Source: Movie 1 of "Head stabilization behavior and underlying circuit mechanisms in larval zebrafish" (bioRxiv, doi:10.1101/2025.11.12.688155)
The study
The authors tilt larval zebrafish in the pitch axis (nose up or nose down), film their posture from the side, and look for the muscles and neural circuits behind any response.

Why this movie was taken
It is an example trial from the basic behavioural test. A 6-day-old larva is held by the head in agarose; the agarose behind the head is removed so that trunk and tail can move. The chamber stands on a motorised rotation stage and is tilted 45° head-up from about horizontal (maximum 25°/s). Transmitted infrared light, no fluorescent marker. The genotype of this fish is not stated. Left: raw movie. Right: the same movie rotated and registered on the head, so the head stays in place and faces left. The white lines with small circles on the right are not explained in the caption; they are probably the lines fitted to the dorsal head and trunk contours to measure body bend angle. Filming is described at 100 frames per second; playback is at real speed. No clock or scale bar.

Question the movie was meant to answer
Does the shape of the body relative to the head change when the fish is tilted head-up, and if so how and when?

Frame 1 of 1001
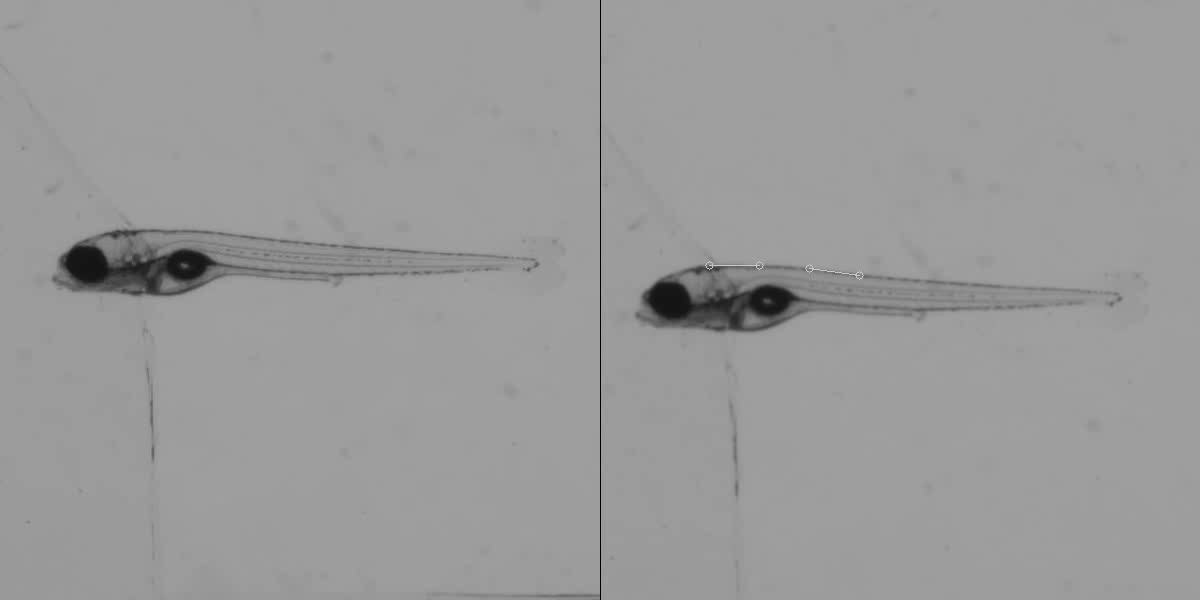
The system is the postural control loop of a 6-day-old larva: sensors of gravity and rotation in the inner ear, brainstem and spinal circuits, and the trunk muscles they drive. From other work, the utricular otolith is the main gravity sensor at this age; the semicircular canals are still too small to sense most rotations well. Vestibular neurons reach spinal motor neurons directly or through reticulospinal cells, and the segmental muscles on either side of the notochord bend the body, dorsal muscle upward and ventral muscle downward. The gas-filled swim bladder, dark because it refracts light, provides lift just behind the head, while denser tissue lies in front of it and behind it. Bending the body could therefore shift the balance of weight and buoyancy and help right the fish.

Agarose fixes the head, so the fish cannot correct its head pitch. Any response to the nose-up tilt must appear in the free trunk and tail.

Now the larva lies near horizontal, with an inflated swim bladder and a nearly straight tail. The trunk's dorsal contour slopes gently tailward, about 7–8° from the head line. This is the baseline, probably normal anatomy plus resting tone; one frame cannot show whether muscles are active.

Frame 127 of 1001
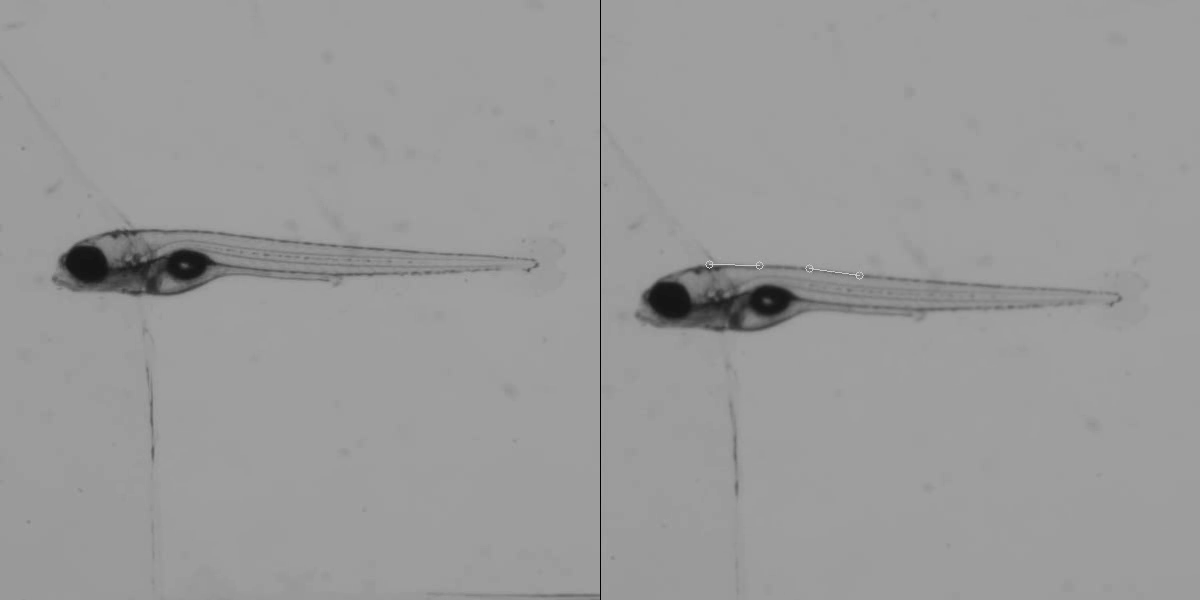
The postural system holds steady: the larva stays near horizontal, and its trunk keeps the same angle to the head over about 1.3 s (at 100 frames per second). The dorsal contour still slopes about 7–8° from the head line, and the tail tip stays in the same place in every frame compared. The tilt has not begun, so the utricles are probably sending a steady gravity signal with nothing new to trigger a response.

This makes the slope a stable resting posture rather than a moment caught in mid-movement. It does not show whether the muscles are silent, because balanced tone in dorsal and ventral muscle would look the same as passive anatomy. The frames compared are about 0.2 s apart, so a very brief twitch could be missed, but none left a lasting change in posture. A later bend that outlasts the tilt's onset can be judged against this quiet baseline.

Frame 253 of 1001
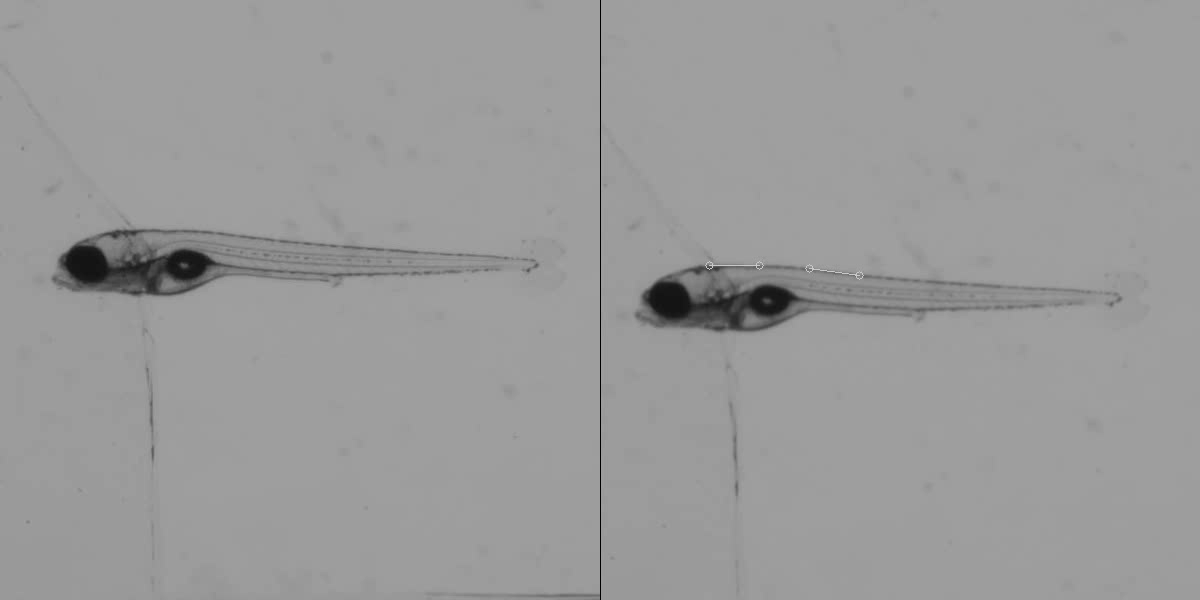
The larva's posture has still not visibly changed. About 2.5 s into the movie it remains near horizontal and its trunk slopes about 7° from the head line as before. The tilt has not begun, so the gravity signal from the utricles is probably still steady.

The longer baseline adds one point: the free trunk barely sags under its own weight and buoyancy. Since the start the tail has crept ventrally by only about 0.1% of body length, perhaps slow settling or a slight change in muscle tone. A drift this slow could not account for a later bend of several percent. No swimming bout appears either, even at intervals of 0.02 s. Free larvae of this age swim in short bouts about once a second, depending on light (PMC10849565), and head-fixed ones probably less often, so this is a quiet fish rather than one caught between tail beats.

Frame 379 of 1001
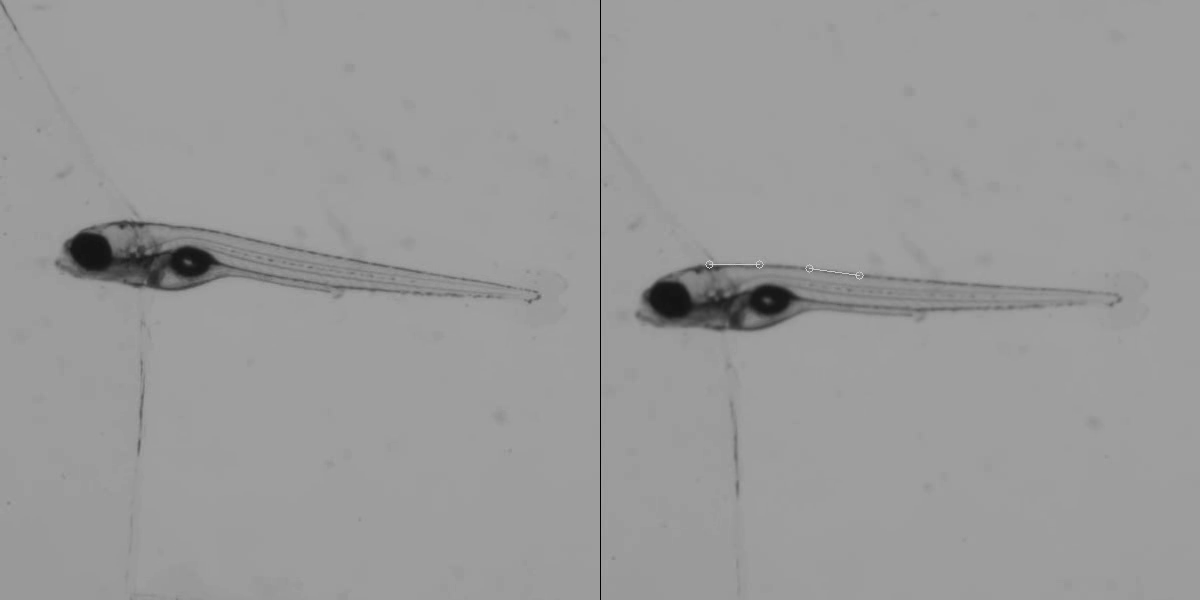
The larva first makes a tiny spontaneous adjustment, and then the tilt begins. At about 2.65–2.75 s, half a second before any rotation, the trunk and tail shift ventrally by about 0.2% of body length within 0.1 s and largely stay there, while the head and agarose stay still. Such a quick, lasting step probably reflects a small change in muscle tone, and it cannot be a response to the tilt.

The stage holds the fish level until about 3.2 s, then rotates it slowly at first and faster afterwards, reaching roughly 6° head-up by 3.8 s. The agarose edges turn with it, so the stage is moving the fish. The utricular otolith should now be pulled tailward, deflecting hair bundles and exciting the hair cells tuned to that direction. At 6° this shear is only about a tenth of gravity.

During this first half second of rotation the trunk still slopes about 7° from the head line and the tail tip keeps its place, so muscle has produced no net bend. The vestibular signal may still be too weak, or the circuit may need time to build force. Nor does lagging water, which would push the tail dorsally as it swings down, noticeably bend it at these speeds.

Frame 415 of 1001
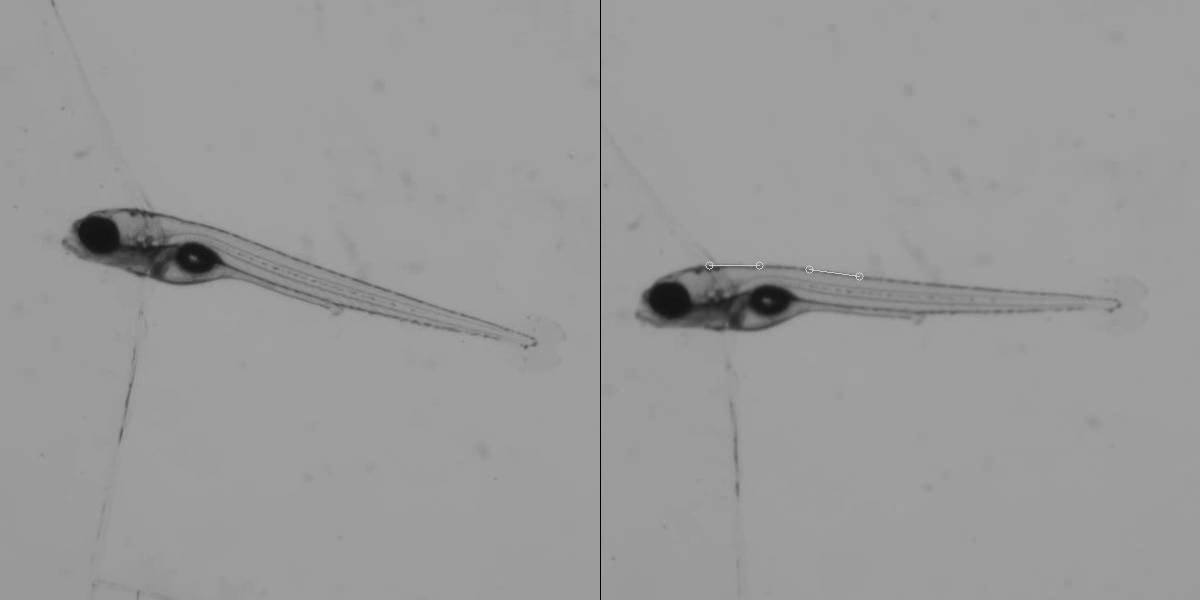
The larva begins a ventral bend. Relative to the fixed head, the trunk keeps its shape until about 3.95–4.0 s, when the head is roughly 9–10° nose-up. The trunk just behind the swim bladder then starts to turn ventrally, the rear trunk and tail turn with it, and by 4.15 s the tail tip has moved ventrally by about 1% of body length. The trunk slope has steepened by about 1°.

Meanwhile the stage turns the head from about 6° to 13° nose-up, speeding up from about 16 to 24°/s. The tailward pull on the utricular otolith therefore more than doubles, to nearly a quarter of gravity, which should drive the hair cells and vestibular neurons harder.

The direction favours an active cause. Water resisting the downswinging tail would push it dorsally, and tilting reduces the part of the tail's weight that could make it sag ventrally. Stronger ventral tone or weaker dorsal tone would both fit. The shift is smooth and one-directional, with no swimming bout.

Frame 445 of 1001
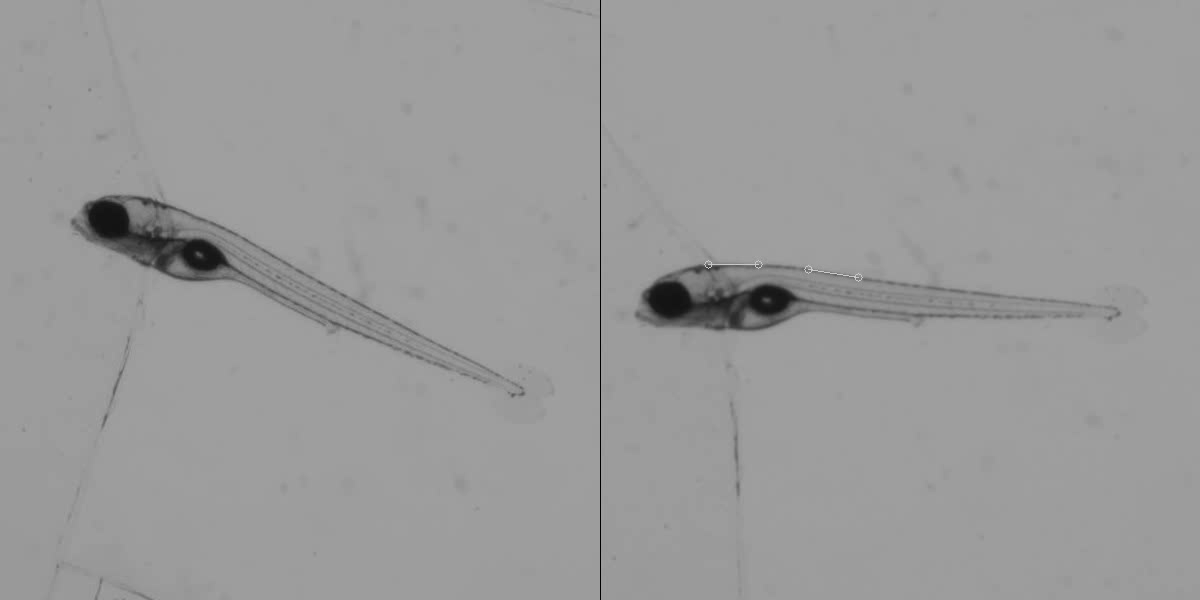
The larva's ventral bend grows steadily as the stage nears its top speed. Between about 4.15 and 4.45 s its tail tip moves ventrally relative to the fixed head by a further 1.5–2% of body length, and the anterior trunk slope steepens from about 8° to 9° from the head line. The tail itself stays nearly straight, so most of the bending is probably in the anterior trunk, around and just behind the swim bladder.

The stage turns at about 25°/s, taking the head from 13° to about 21° nose-up and the tailward shear on the utricular otolith to more than a third of gravity. Water drag on the downswinging tail should now push dorsally most strongly, yet the tail goes the other way, which strengthens the case for muscle. The smooth movement, without tail beats, suggests graded tone from vestibular drive rather than swimming; which muscles contract or relax cannot be seen.

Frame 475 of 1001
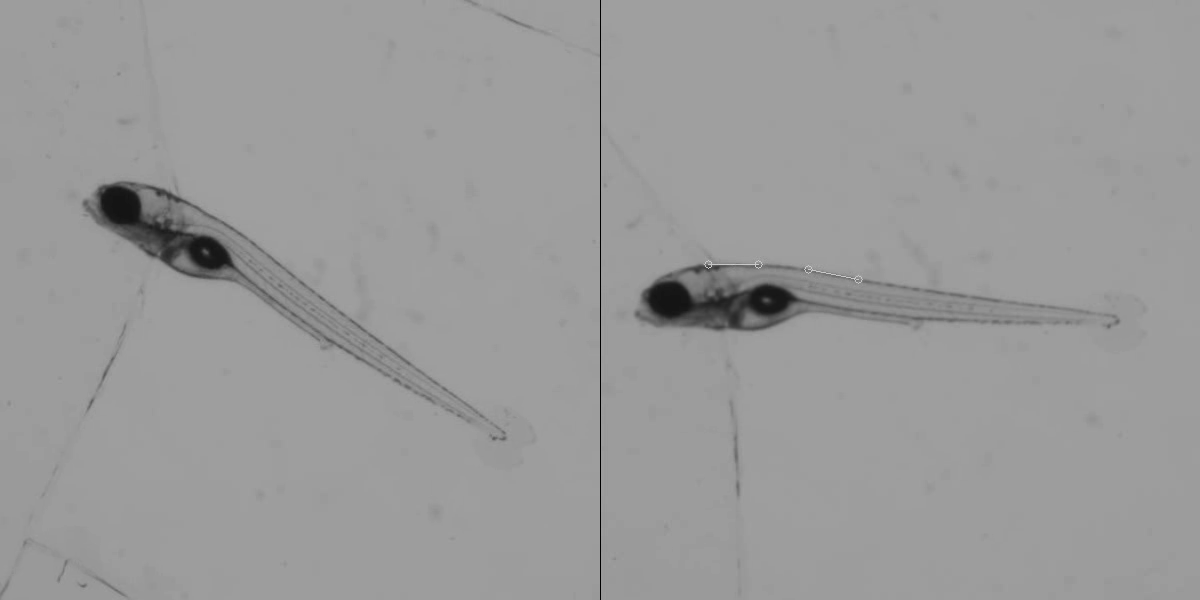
The larva keeps deepening its ventral bend as the nose-up stimulus grows. Relative to the fixed head, its tail tip moves ventrally by about another 1.5% of body length, and the anterior trunk slope steepens from about 9° to 10°. The rear trunk and tail stay nearly straight and show no tail beats, so this is still a smooth change of posture.

The head turns from about 21° to 28° nose-up at a steady 25°/s, so the tailward pull on the utricular otolith nears half of gravity. Since speed is steady while the bend still grows, vestibular drive probably follows tilt angle more than speed; slow build-up of muscle force would look similar.

In a free fish, this bend would move the tail forward while the low-density swim bladder shifted the other way, probably separating lift from weight so that the nose turns down. In roll, such a misalignment of buoyancy and gravity rights the fish, and it fails when the swim bladder is deflated (PMC10006170). Here the fixed head prevents any correction, so the gravity error keeps growing.

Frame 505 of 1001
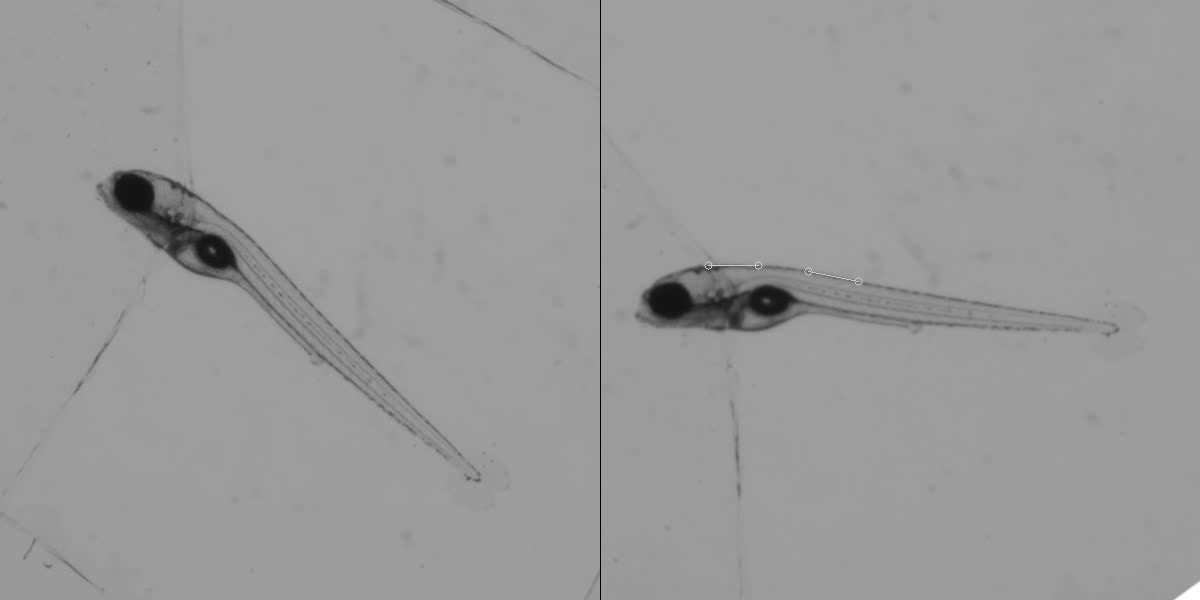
The larva is still adding to its ventral bend as the stage turns it further nose-up. Its tail tip moves another 1.5–2% of body length ventrally relative to the fixed head, in a gradual movement with no tail beats. The trunk slope steepens by about another degree, to roughly 11° from the head line, with the rear trunk and tail turning by a similar amount.

The head goes from about 28° to 35–36°, raising the tailward shear on the utricular otolith to almost 0.6 of gravity. The stage holds 25°/s at first and begins to slow near the end, to about 22°/s. With drag steady and then easing slightly, the growing bend again points to muscle following the rising gravity error. Only the hold after the tilt can separate this from slowly developing force.

In roll tilts, earlier work traced a similar slow body bend from the tangential vestibular nucleus through the midbrain nMLF to slow-type posterior hypaxial muscles beside the swim bladder (PMC10006170). A related pathway could act here, but the movie shows neither neurons nor which muscles shorten.

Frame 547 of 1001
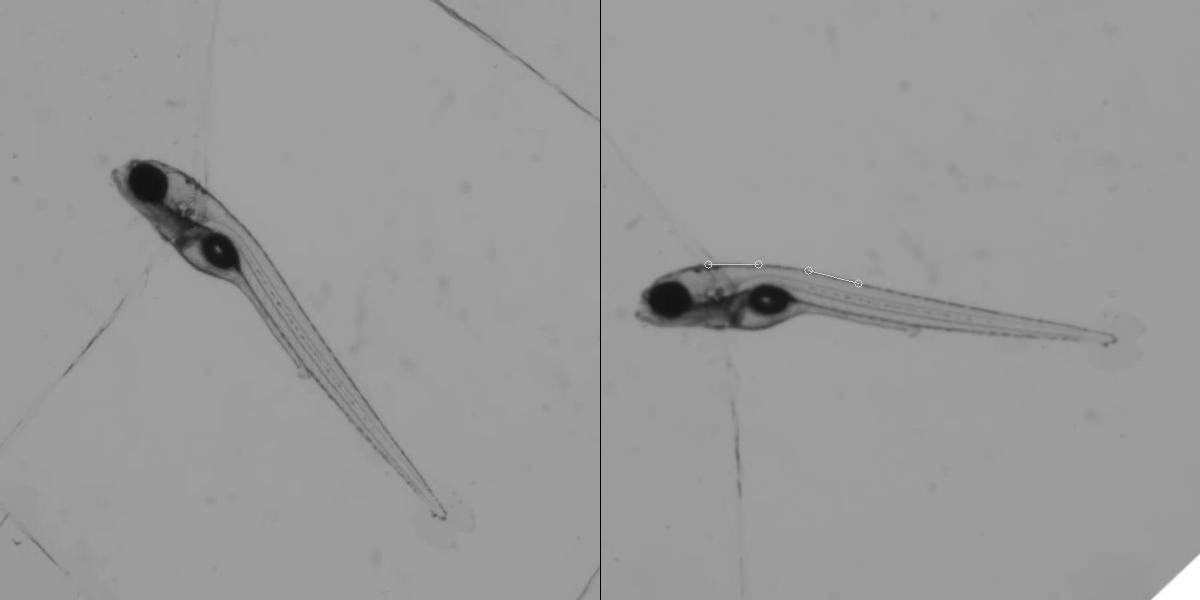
The larva's ventral bend keeps deepening as the stage slows, so the response does not follow rotation speed. Relative to the fixed head, the tail tip moves ventrally by roughly another 2% of body length, reaching about 8% from baseline. The anterior trunk slope steepens from about 11° to 13°, nearly twice its resting value. The movement slows toward the end, again without tail beats.

The head turns only from about 36° to 42–43° nose-up, as the stage slows from about 22 to 12°/s, raising the tailward shear on the utricular otolith from about 0.6 to just under 0.7 of gravity. Sustained otolith drive with slowly building muscle force would fit, and so would a direct response to tilt angle.

Slowing weakens one earlier argument: drag on the tail now eases, and water still moving with the rotation could push it ventrally. Such an effect should be small, since drag caused no visible bend at onset, and should fade soon after the stage stops, whereas muscle tone should persist.

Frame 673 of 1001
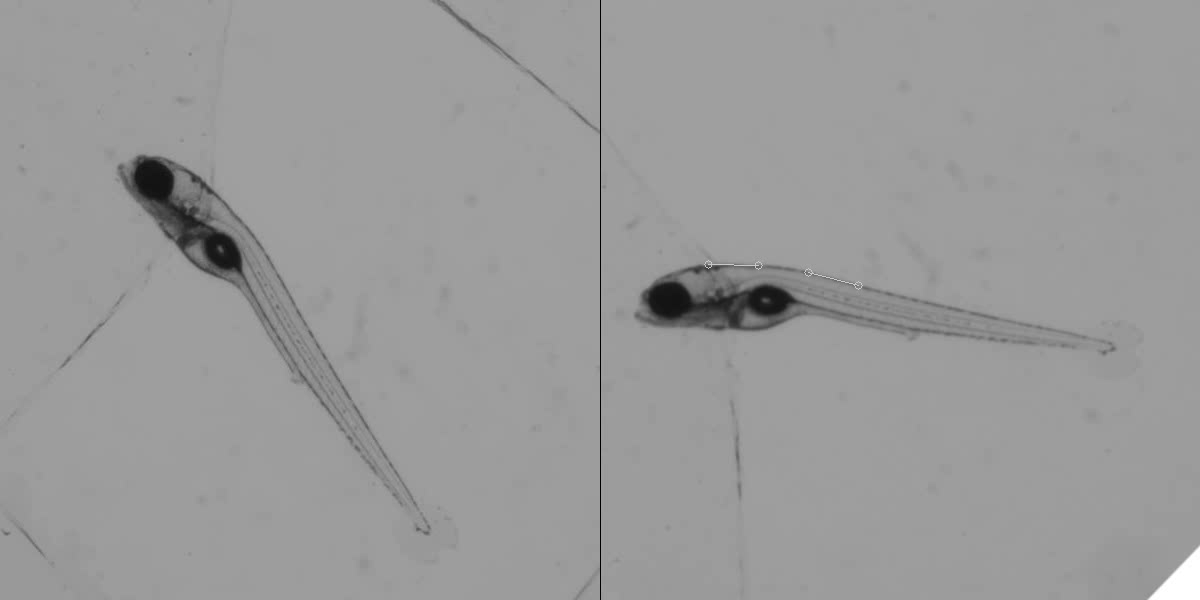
The larva is now holding its ventral bend against a steady tilt, as expected of a tonic, gravity-driven posture. The stage brings the head from about 42–43° to roughly 45° nose-up and stops by about 5.9 s. During this slow last part the tail tip moves ventrally by another 1% of body length. It then creeps by perhaps 0.5% more and levels off about 10% from baseline, with the anterior trunk slope near 14°.

For about 0.8 s after rotation ends, the bend shows no recoil and no tail beats. A body bent only by moving water should have begun to spring back by now, so water is an unlikely cause. Continued utricular drive, at about 0.7 of gravity, probably keeps trunk muscle active. Fatigue-resistant slow fibres would suit this, and in roll bends slow but not fast hypaxial fibres were active (PMC10006170), but fibre types cannot be seen here. The slight creep may reflect force lagging the signal. A longer hold would test for adaptation.

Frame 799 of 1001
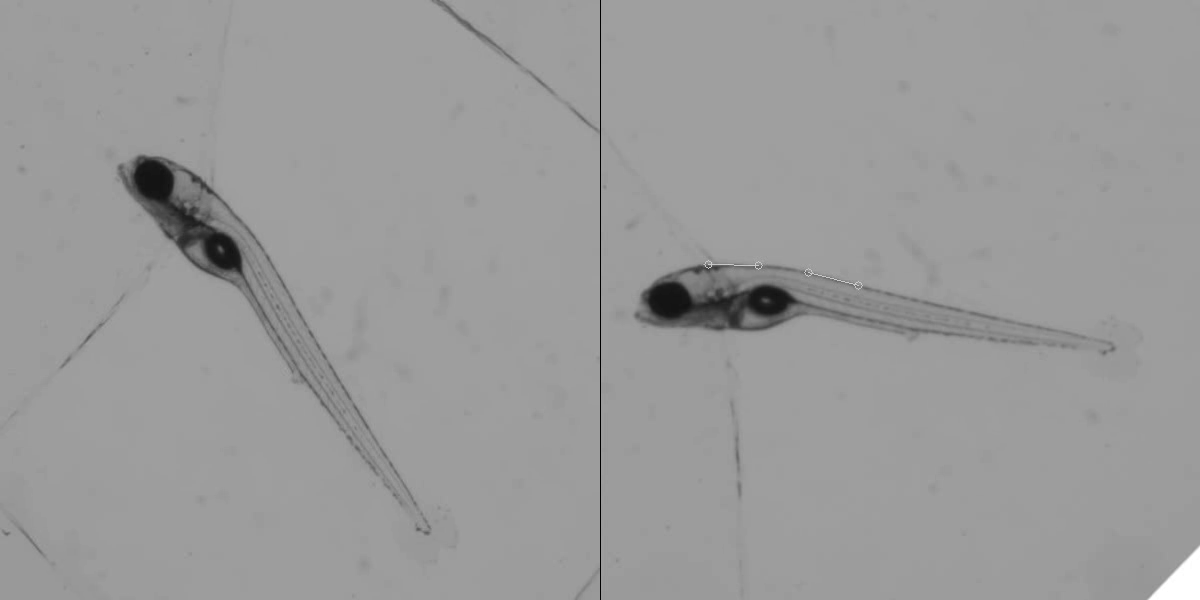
The larva holds its ventral bend without visible change from about 6.7 to 8.0 s, now roughly 2 s after the stage stopped. Relative to the head, the anterior trunk slope stays near 14°, the tail tip stays about 10% of body length from baseline, and no tail beats are seen. The earlier creep ends at about 7.3–7.5 s, when the bend is at its deepest.

The vestibular drive and muscle force have therefore probably settled into a near balance, with no adaptation or fatigue large enough yet to relax the posture. A brief rotation signal would need central storage to last this long, whereas the utricle still senses the uncorrected tilt.

A passive share of the bend cannot be ruled out from this view, because weight and buoyancy act differently at 45°. The tail's smaller sideways weight should favour straightening, but reduced sideways lift from the swim bladder could favour a ventral bend. A paralysed fish would test this passive contribution.

